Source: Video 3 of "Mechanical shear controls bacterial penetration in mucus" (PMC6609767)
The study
The authors film bacteria swimming in cow cervical mucus, prepared in different ways (unsheared, squeezed between glass plates, or laid down as a thread or thin film), to learn how the organisation of the mucus affects bacterial motility.

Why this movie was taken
It belongs to the thin-film experiments, meant to model thin mucus layers over epithelial cells. A thread of mucus is laid on a glass slide with a needle, and a droplet of Bacillus subtilis in growth medium (Terrific Broth) is placed next to it, in a chamber that prevents evaporation. The film has glass below and a liquid-air interface above. The view is a shallow part of the film (meniscus). Single panel, unstained, apparently bright field; bacteria are dark rods and flagella are not visible. The strain is probably 1085, a mutant that almost never tumbles, but this is not stated for the movie. Bright-field recording was at 30 or 50 frames per second (20x or 60x); which applies here, and the playback speed, are not stated. No clock or scale bar.

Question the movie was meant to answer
How do bacteria move in a thin mucus film, and what do they do, individually and together, where it becomes shallow?

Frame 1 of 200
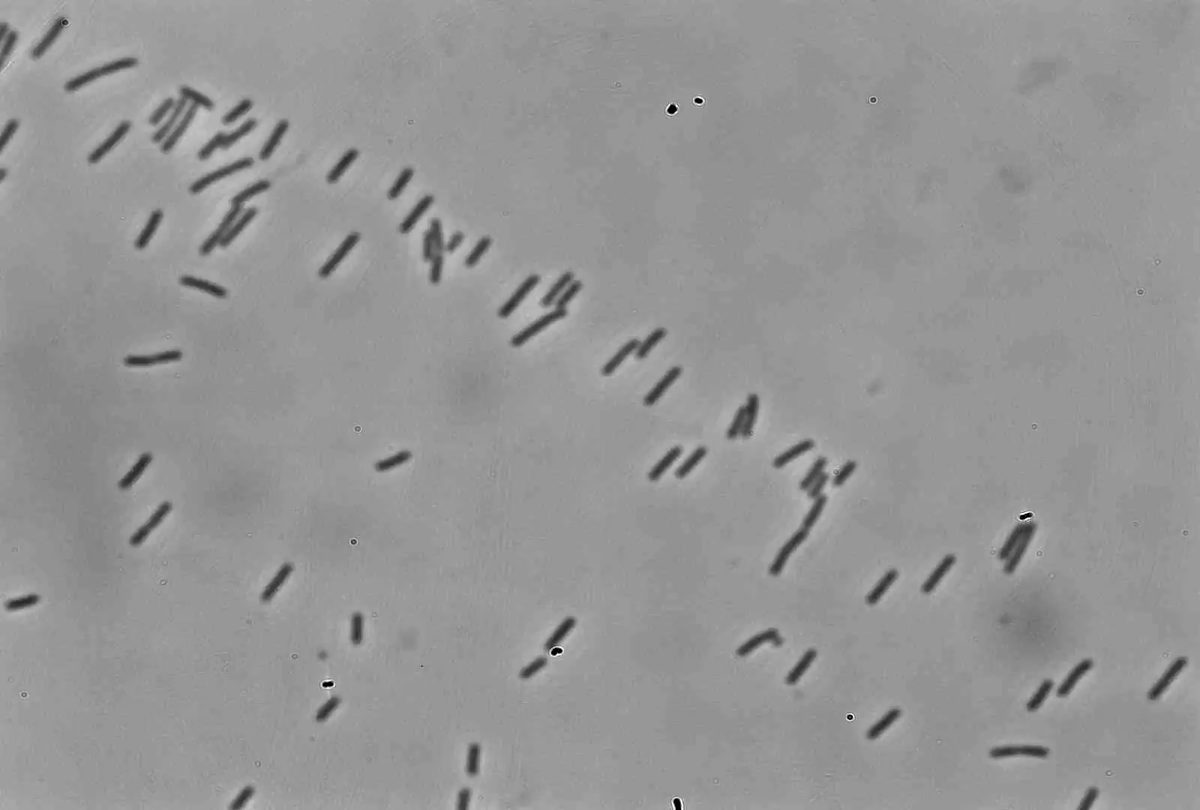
Bacillus subtilis is swimming here in a film of cervical mucus: a hydrated mesh of mucin glycoproteins whose strands can be drawn into parallel bundles, here thinning between glass and air. Each rod normally drives itself with a bundle of rotating flagella, too thin to see in this unstained view. If this is the suspected strain 1085, cells hardly ever tumble, so reversing or escaping a dead end would have to come from some other change in the flagella or from the surroundings. The experiment asks what happens when the film becomes about as shallow as a cell is thick, where surface tension and the mucin mesh could both restrain it.

The population is already sorted by the film. Most cells are gathered in an oblique band, and the area beyond it holds none, so the band probably marks the depth limit they can penetrate. Most rods there point across the band, toward the empty side, and several lie side by side in groups of two to four, whereas cells behind it are sparser and more variably oriented. This shared direction could reflect aligned mucins, steering by the depth gradient, or both. Longer, kinked rods are probably undivided pairs or touching cells. One frame cannot show who is swimming and who is stuck.

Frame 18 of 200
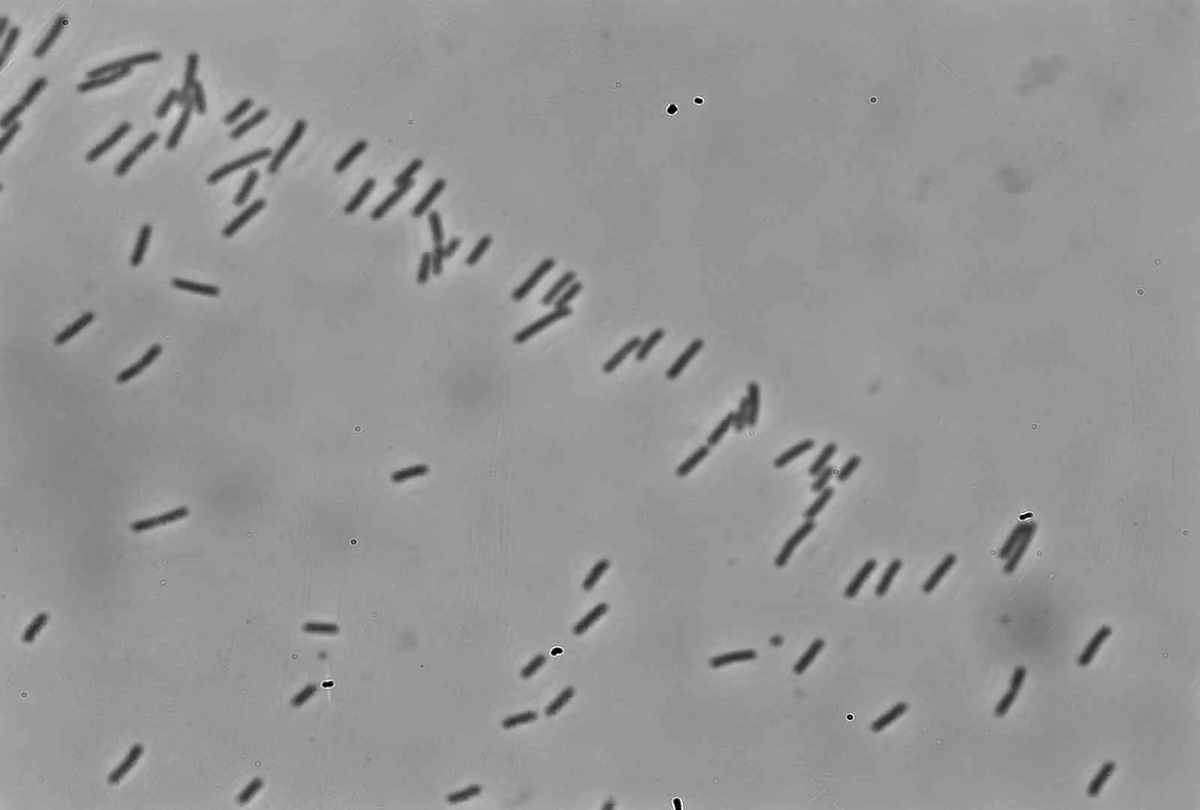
The bacteria can reach the shallow margin under their own power, but it stalls them. One rod behind the densest part of the band swims straight toward it at roughly half to three-quarters of a body length per frame, then slows over about five frames and almost stops among cells already there. Most band cells stay put or creep, and the front row inches outward by about a fifth of a body length without any cell breaking ahead. The film is probably thin enough there that surface tension and mucins resist more strongly than the flagella can push.

The trap is leaky. A group of side-by-side rods loosens, and two rods in turn slide out and swim back into deeper film at up to about a body length per frame, body axis nearly unchanged, so they probably backed out rather than turned. In other work, *B. subtilis* reverses at obstacles by moving its flagellar bundle to the opposite pole; flagella are invisible here, so that remains a guess.

Turning is possible where the film is deeper: a curved rod lying crosswise there swims round an arc into the shared axis and leaves. A few other deep-film rods pivot without travelling, probably because their body or a flagellum sticks to the glass while the motors still turn.

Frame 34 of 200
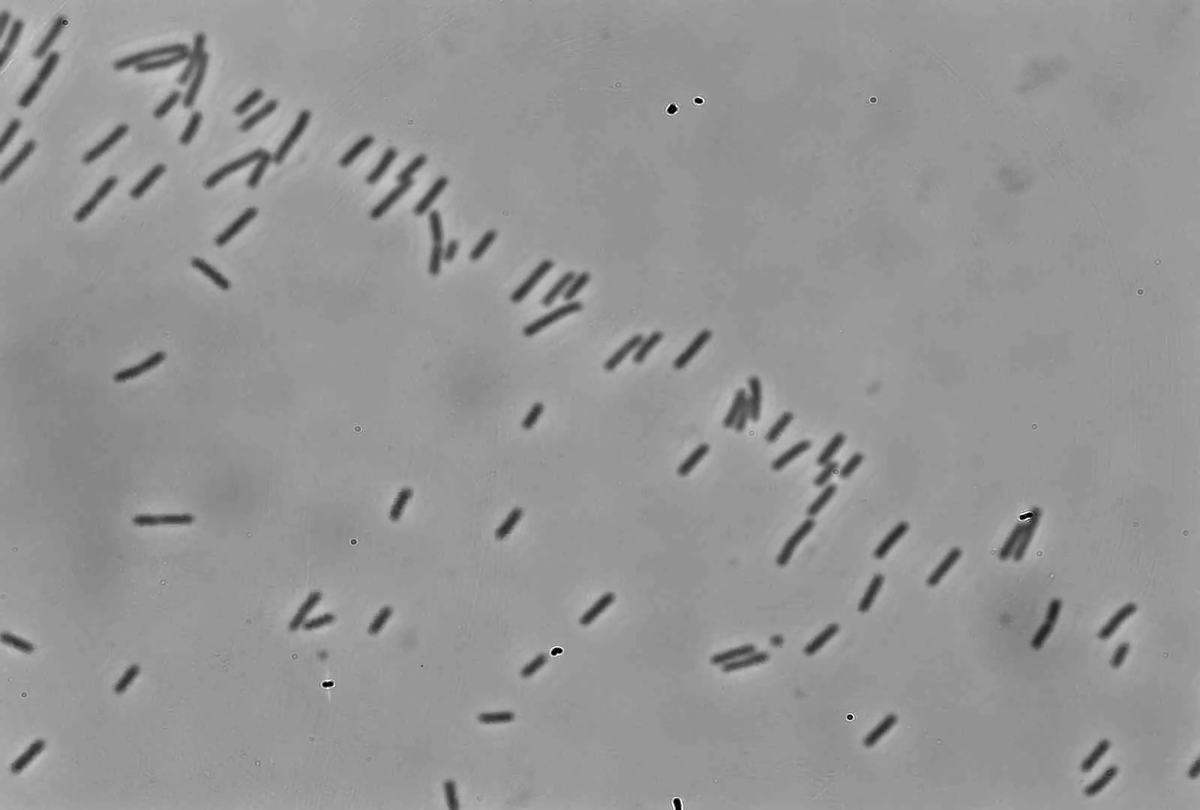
The shallow margin exchanges individual bacteria while its front creeps. Several front rods move forward by a fraction of their length as others hold still, so they probably push against stiff resistance rather than drift with the film. The front row gains about a fifth of a body length on the empty side, with no cell breaking ahead.

One swimmer turns back without touching the margin. Roughly four body lengths short of it, the rod slows, bends and swings round an arc within about seven frames, then swims off into deeper film at about a body length per frame. This U-turn contrasts with the straight backing out at the band; its flagellar bundle probably stays at one pole while the body turns.

Newcomers settle alongside stopped cells: one rod lines up with a small cluster, and another slows and parks just beside. A pair also forms behind the band at a shallower angle than most band cells; capillary attraction between cells deforming the surface is one possible cause, mucin guidance another.

A long rod near the dense end leaves late, moving rearward with little change of axis, again suggesting backing out. Nearby, a pivoting cell swings, then seems to shift toward the band and turn into its direction, so that attachment was probably temporary. Other pivoting cells only rock in place.

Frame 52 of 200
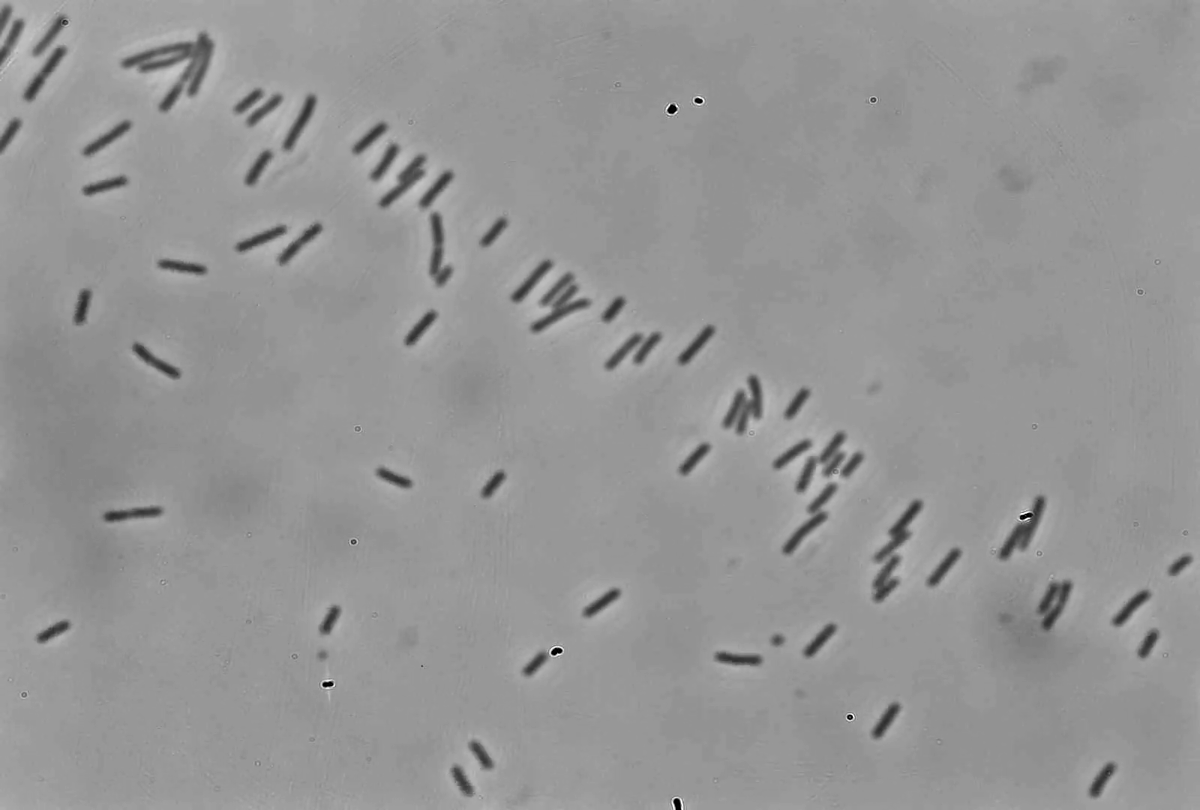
The margin now gathers bacteria into larger groups because each newcomer loses its speed there. One rod swims in at roughly half a body length per frame, then creeps forward over many frames to a gap in the band, as expected if resistance rises steeply where the film thins. Farther along, arrivals build a staggered group of about four around a stalled rod, and another swimmer docks beside a single long cell. Stalling in the same shallow strip could explain this crowding; capillary attraction may add to it.

Contact holds less well in deeper film. The shallow-angled pair splits: one member appears to swim on to the band while the other stays and swings, probably tethered to the glass. A swimmer pressed against a pivoting cell also comes free.

Escape by reversal gets further support: a long, bent rod at the back of the band slides rearward nearly along its own axis, without turning around, and soon leaves view. Meanwhile the front row gains about a third of a body length on the empty side, although individual arrivals stall.

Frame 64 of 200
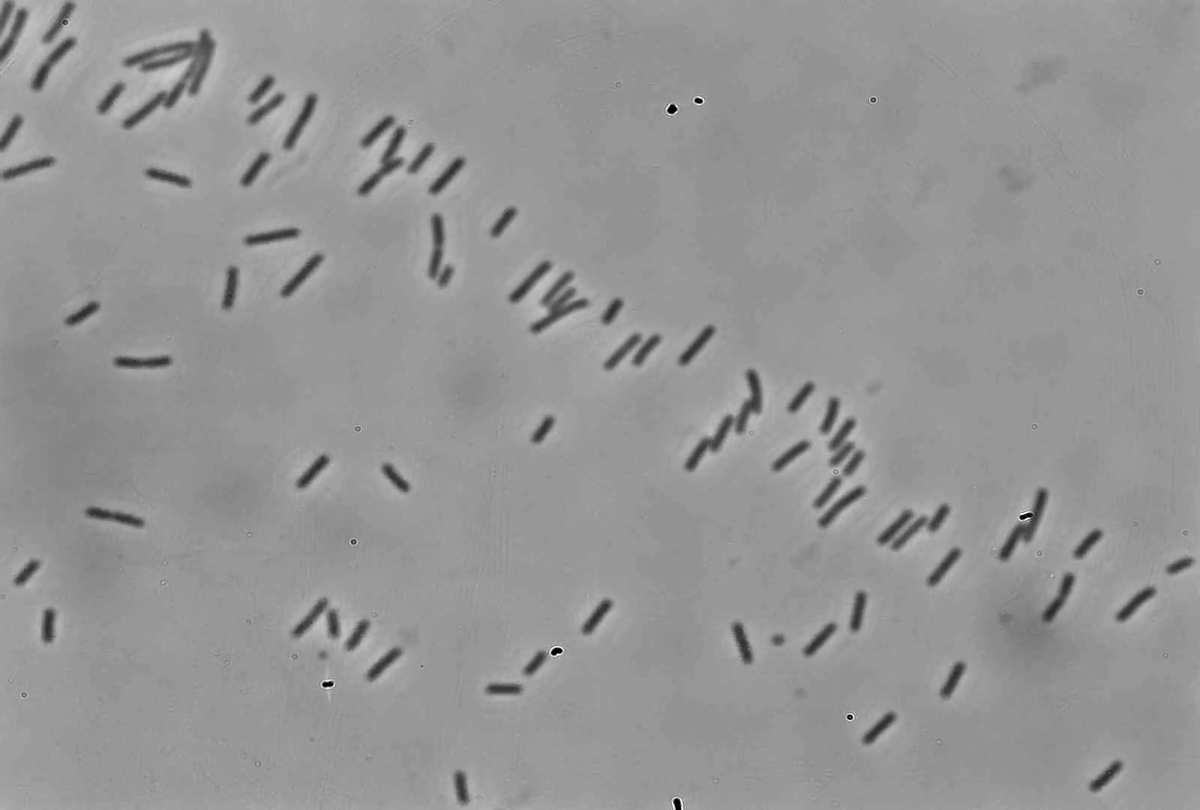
The margin releases bacteria as well as collecting them, so its crowding reflects turnover more than permanent capture. A swimmer that has just slid past a tethered, shallow-angled cell reaches a band cluster and docks. Soon afterward a different rod already there slides out rearward, gaining speed with its axis nearly unchanged.

Another cell shows a whole reversal. Having swum in from deep film, it slows, hangs almost still for about six frames some four body lengths short of the front row, then retreats along nearly the same line, reaching close to a body length per frame, its axis shifting by only a few degrees. Neighbours stay, so no drift carried it, and it did not need to touch the margin to reverse. In the study's companion movie of a single cell with stained flagella, the bundle trails from the opposite side after such a reversal; the same probably happens here unseen.

Side-by-side contact is also weak enough to undo. The staggered group of four loses its rear member, which stops roughly a body length back, while the others rearrange side by side; the earlier picture of steadily growing groups was too simple.

Meanwhile, several swimmers enter deep film on nearly parallel courses toward the band, perhaps following aligned mucins. Tethered cells continue pivoting without travelling.

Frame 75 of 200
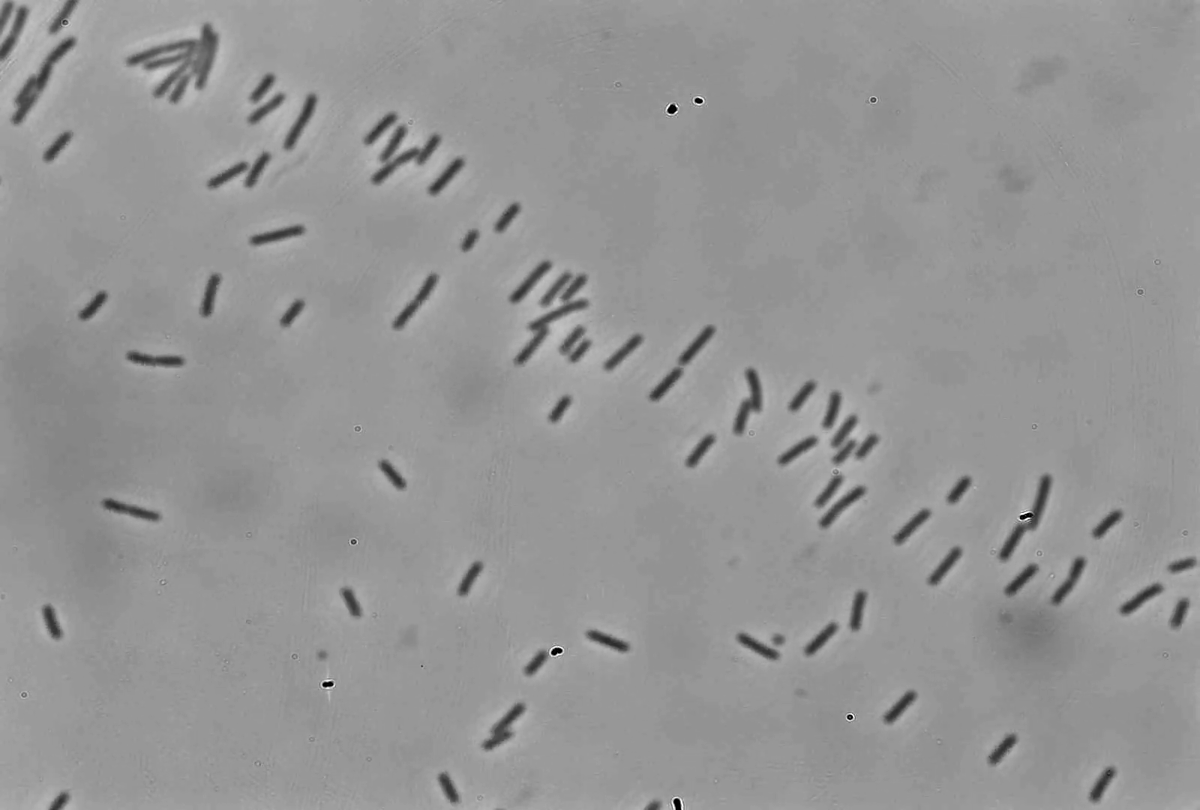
The margin works as a two-way exchange, each bacterium driving itself. The clearest case lies just behind the band: a long, kinked rod slides back into deeper film while the short cell touching it heads the opposite way and parks near the edge. No shared flow could separate neighbours like this.

Two swimmers cross the deep film on parallel tracks a body width or more apart, at slightly under a body length per frame, passing a pivoting cell. The longer slows sharply at a band cluster; the shorter ends beside a band cell that has crept back to meet it. Similar headings and speeds could explain their joint travel, whereas capillary attraction might help that final pairing.

Exits mirror arrivals. One member of a side-by-side pair and the rear rod of a staggered group both back out without turning around. The first gathers speed as it retreats, which fits resistance falling with depth, and its partner stays. The front row, still inching outward, now lies about one body length beyond its starting line.

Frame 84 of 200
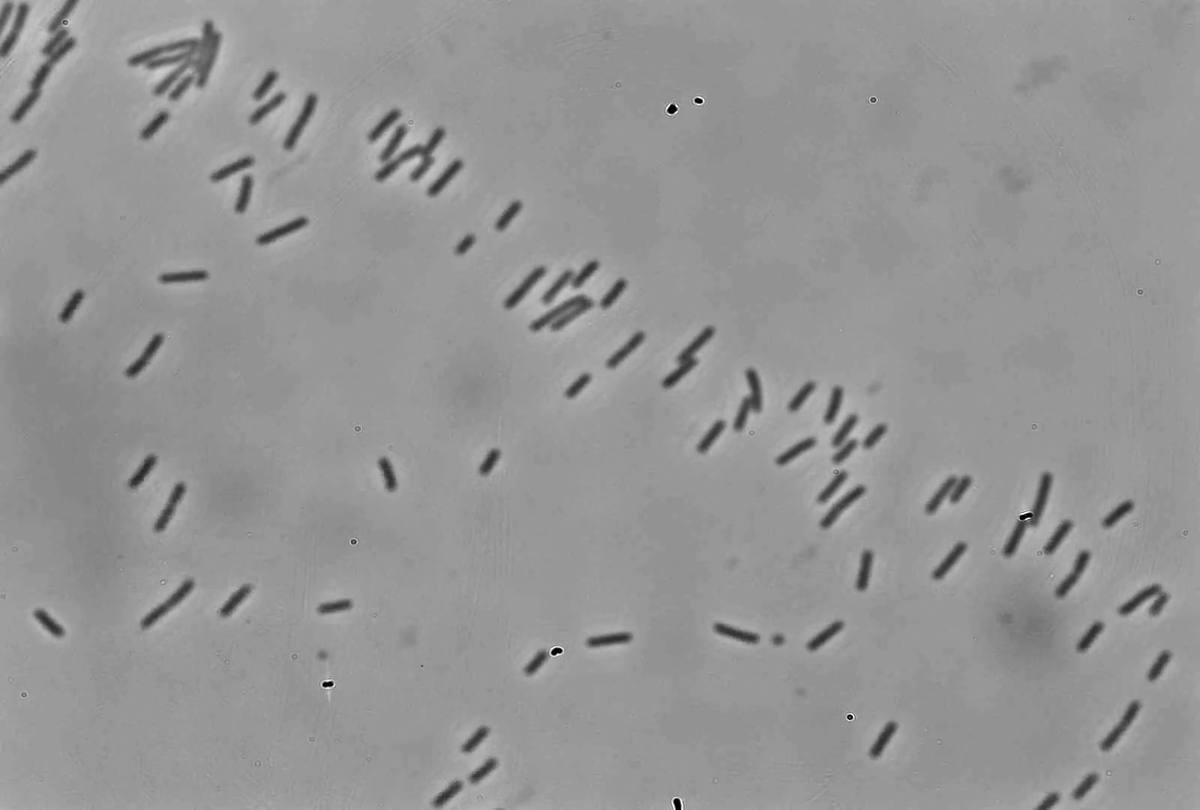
The bacteria's speed now tracks where they are in the film, as expected if resistance changes smoothly with depth. The long, kinked rod that backed out continues into deeper film, almost straight and gaining a little speed. A short swimmer does the opposite, gradually slowing as it nears a band cluster and then docking.

Within the central cluster, one rod slides alongside a bent neighbour within a few frames and stays parallel, consistent with capillary attraction, mucin guidance, or simple packing against a stalled body. Just behind, one short cell retreats and briefly pauses while another creeps to the band, again ruling out shared drift.

In deep film, a tethered cell swings steadily through about half a turn around a fixed spot, going beyond the rocking described earlier. Its flagellar motor is probably stuck to the glass by its filament and spinning the body instead; turning in one sense would suit a strain that rarely tumbles. No cell crosses the margin.

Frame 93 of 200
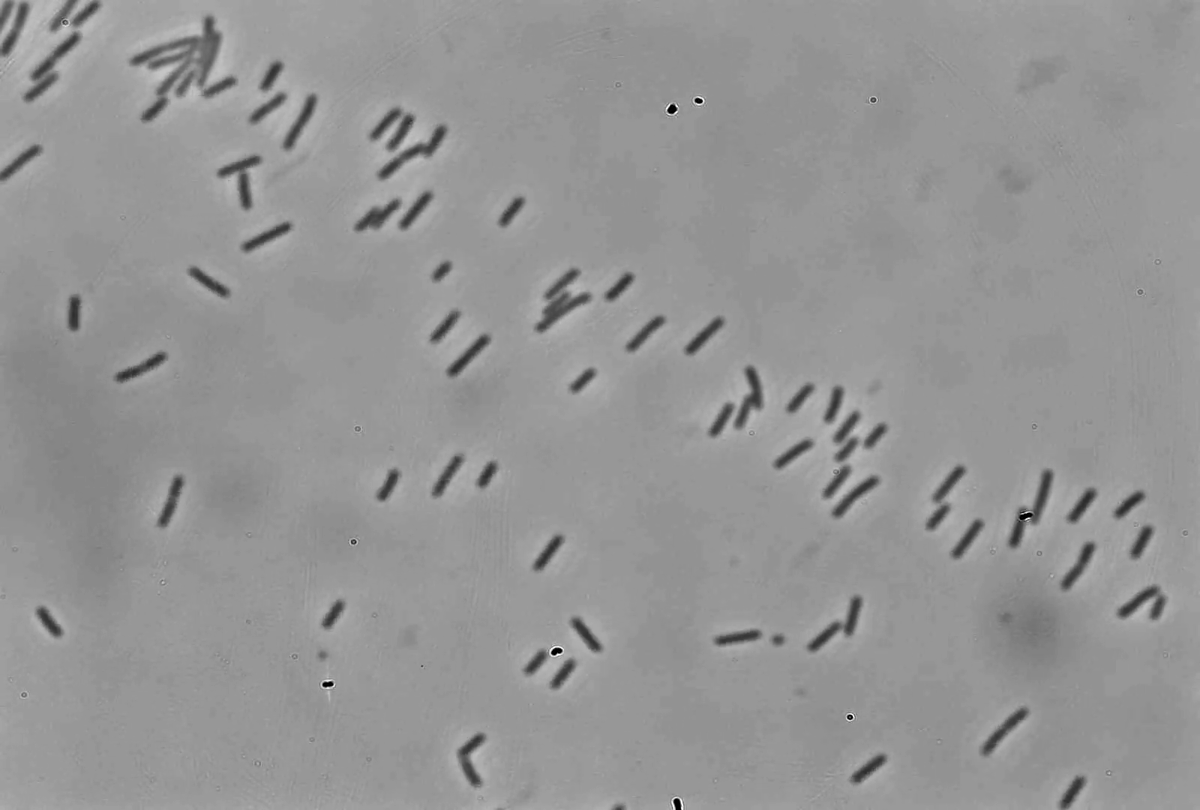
The margin is shedding several bacteria at once, with no common flow carrying them away. Two rods slide rearward from the central cluster and a third leaves a staggered pair, all with little change of axis; the pair's departing member gains speed while its partner stays. Meanwhile a swimmer from deep film runs the opposite way and meets cells backing out of the next cluster. Opposed traffic this close together again points to individually reversed thrust, probably by reorganised flagellar bundles.

Depth is not the only control on speed, so the smooth relation in my last note was too simple. The first long rod to leave the central cluster moves quickly, then almost stalls a body length or two behind it. Another rod retreating from the band stops against a stationary cell. Weaker thrust, local mucin obstruction or sticking to neighbours could explain these incomplete escapes.

The front row inches outward by about a tenth of a body length, and several anchored cells keep swinging in place.

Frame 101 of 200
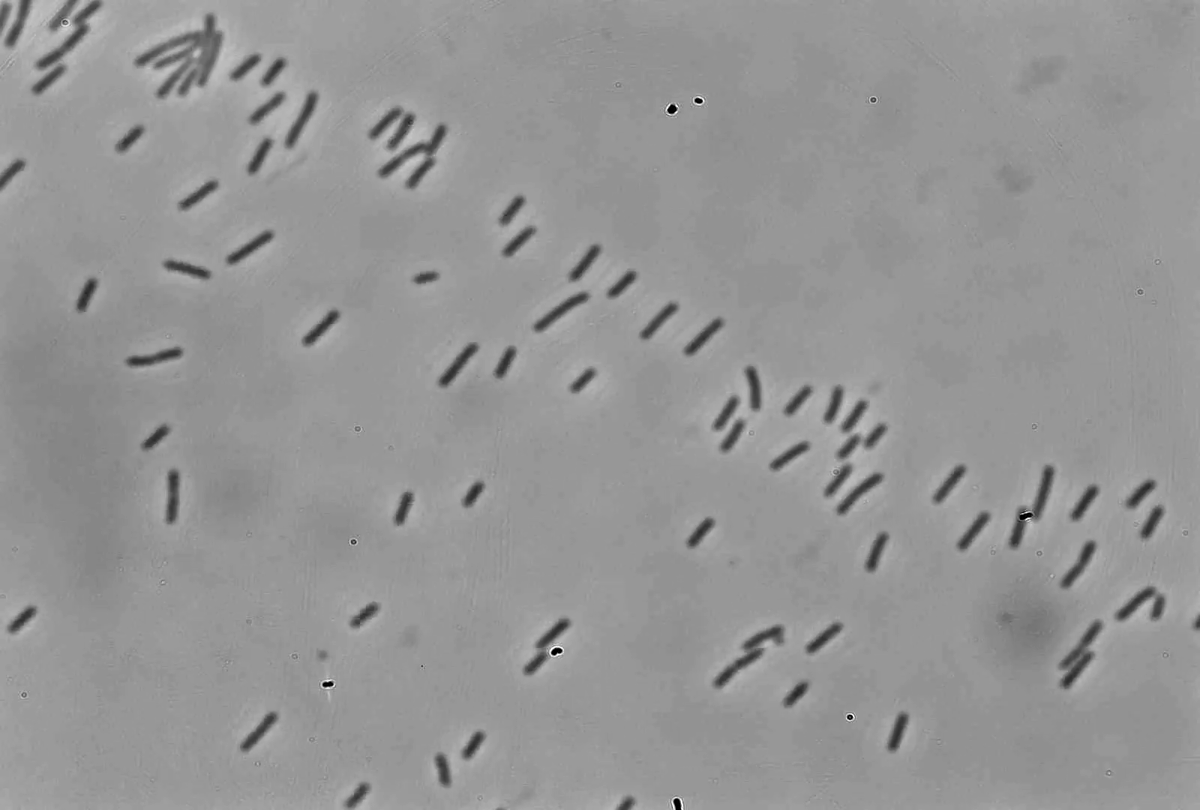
Neighbours at the margin now part in opposite directions, so contact neither holds them together nor makes them reverse together. Of two touching short rods behind one cluster, one advances and docks while the other backs away beside a longer cell. The short retreating cell keeps a nearly steady pace, but its longer companion slows to a crawl in deeper film. This again shows that depth alone does not set speed; drag on the longer body, weaker thrust or a local mucin obstruction could be responsible.

The central cluster opens up as one short rod slides rearward along its long neighbour and escapes, with another moving slightly toward the edge. An arriving rod loses speed over several frames and stops beside a front cell, repeating the gradual stall. A second bandward swimmer instead slows from about a body length per frame to a halt nearly five body lengths short of the front, touching nothing.

In deep film, an anchored short cell turns about half a revolution with a brief backward swing, so its rotation is less uniform than the earlier steady example. A rod retreating past another anchored cell touches it and continues, so contact there need not capture it. The front row barely moves.

